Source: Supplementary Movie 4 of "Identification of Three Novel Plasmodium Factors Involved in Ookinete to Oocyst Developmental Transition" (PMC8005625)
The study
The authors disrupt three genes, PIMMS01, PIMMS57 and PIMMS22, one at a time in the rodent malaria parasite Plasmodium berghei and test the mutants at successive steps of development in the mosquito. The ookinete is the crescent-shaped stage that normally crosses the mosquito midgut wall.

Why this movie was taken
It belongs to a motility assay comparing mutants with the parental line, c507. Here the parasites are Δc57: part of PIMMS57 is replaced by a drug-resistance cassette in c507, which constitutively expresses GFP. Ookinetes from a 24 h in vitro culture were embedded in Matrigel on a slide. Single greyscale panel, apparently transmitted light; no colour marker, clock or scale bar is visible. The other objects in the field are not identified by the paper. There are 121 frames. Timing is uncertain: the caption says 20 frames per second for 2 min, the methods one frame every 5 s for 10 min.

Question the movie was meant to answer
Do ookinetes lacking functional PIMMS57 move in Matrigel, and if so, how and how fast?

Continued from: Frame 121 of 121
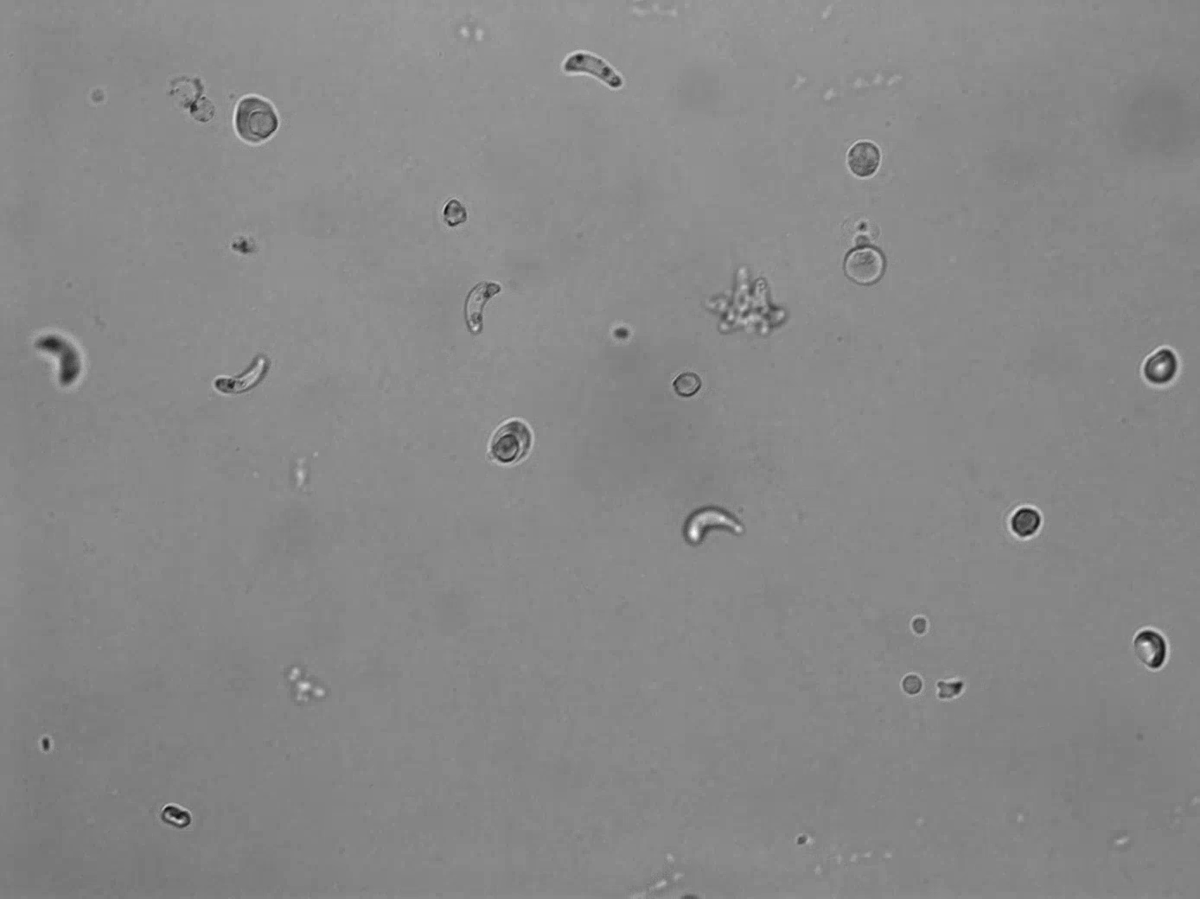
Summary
Δc57 ookinetes kept their gliding motor running for the whole recording. The 121 frames fit 5 s spacing, giving 10 min. In other work, secreted adhesins are drawn rearward by actomyosin beneath the plasma membrane; the movie shows only the resulting motion.

Six ookinetes used it differently. Cells were rolling and shifting by frame 5 (20 s). Four travelled in bursts, often around their own arcs. The left central parasite slid through near-fixed bends in the gel (frames 28-35, 61-67 and 105-113), made its fastest run before frame 75, and ended about three body lengths from its start. The lowest sped up by frame 56, was crossing the field edge by frame 75 (about 6 min) and had gone by frame 114. The uppermost and right central cells rolled nearly in place throughout. The uppermost made over five turns, averaging about 1.7 min each; the right central one took about 1.4 min per turn from frame 40.

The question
Yes: ookinetes lacking functional PIMMS57 move in Matrigel, by rolling, arc-sliding and gliding. Frames 35, 45, 65 and 75 show this best, and frames 1 and 121 show net travel. One rounded cell crept about half a body length and others less, but drift cannot explain front-first paths in different directions.

Speed is answered only partly. Assuming 5 s per frame and 10-12 µm bodies, fast runs reach roughly 10 µm/min, while the left central cell's net displacement averages about 3.5 µm/min. The four travelling cells averaged about 0.2-0.4 body lengths per minute along their paths; four ookinetes in the c507 movie, measured the same way for parts or all of it, gave about 0.2-0.5. Published wild-type cells make 10.5 µm/min and loop every 1.6 min in three-dimensional tracking (PMC4286792). No gross slowing is visible, but a few cells, with motion in depth missed, cannot exclude a modest one.

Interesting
Two ookinetes rotate repeatedly without travelling (uppermost and right central, frames 22-121). Torque may need less front-to-rear adhesion than advance. I am confident that the uppermost turns fully in one direction, because two different straight faces alternate. The mutation is probably not the cause: a c507 control ookinete also rolls nearly in place for minutes, and stationary rotation is a known gait (PMC7471008). Comparing how often mutant and c507 cells do this, with surface-bead transport and CTRP staining, would test it.

The left central ookinete slides through bends nearly fixed in the gel. Either its cytoskeleton yields during steering, or a stiff corkscrew body follows its own helical track; both could help it pass between midgut cells. The near-fixed bend is fairly certain, the cause open. Fast volumetric imaging with labelled microtubules would separate them.

Individual ookinetes switch between stalls and runs (right of centre, frames 16-65; lowest, frames 45-56). Adhesion turnover, calcium or cGMP signalling, or uneven gel could cause this. The switching is fairly certain, its cause unknown. Calcium reporters, signalling inhibitors and gels of different density would help distinguish them.

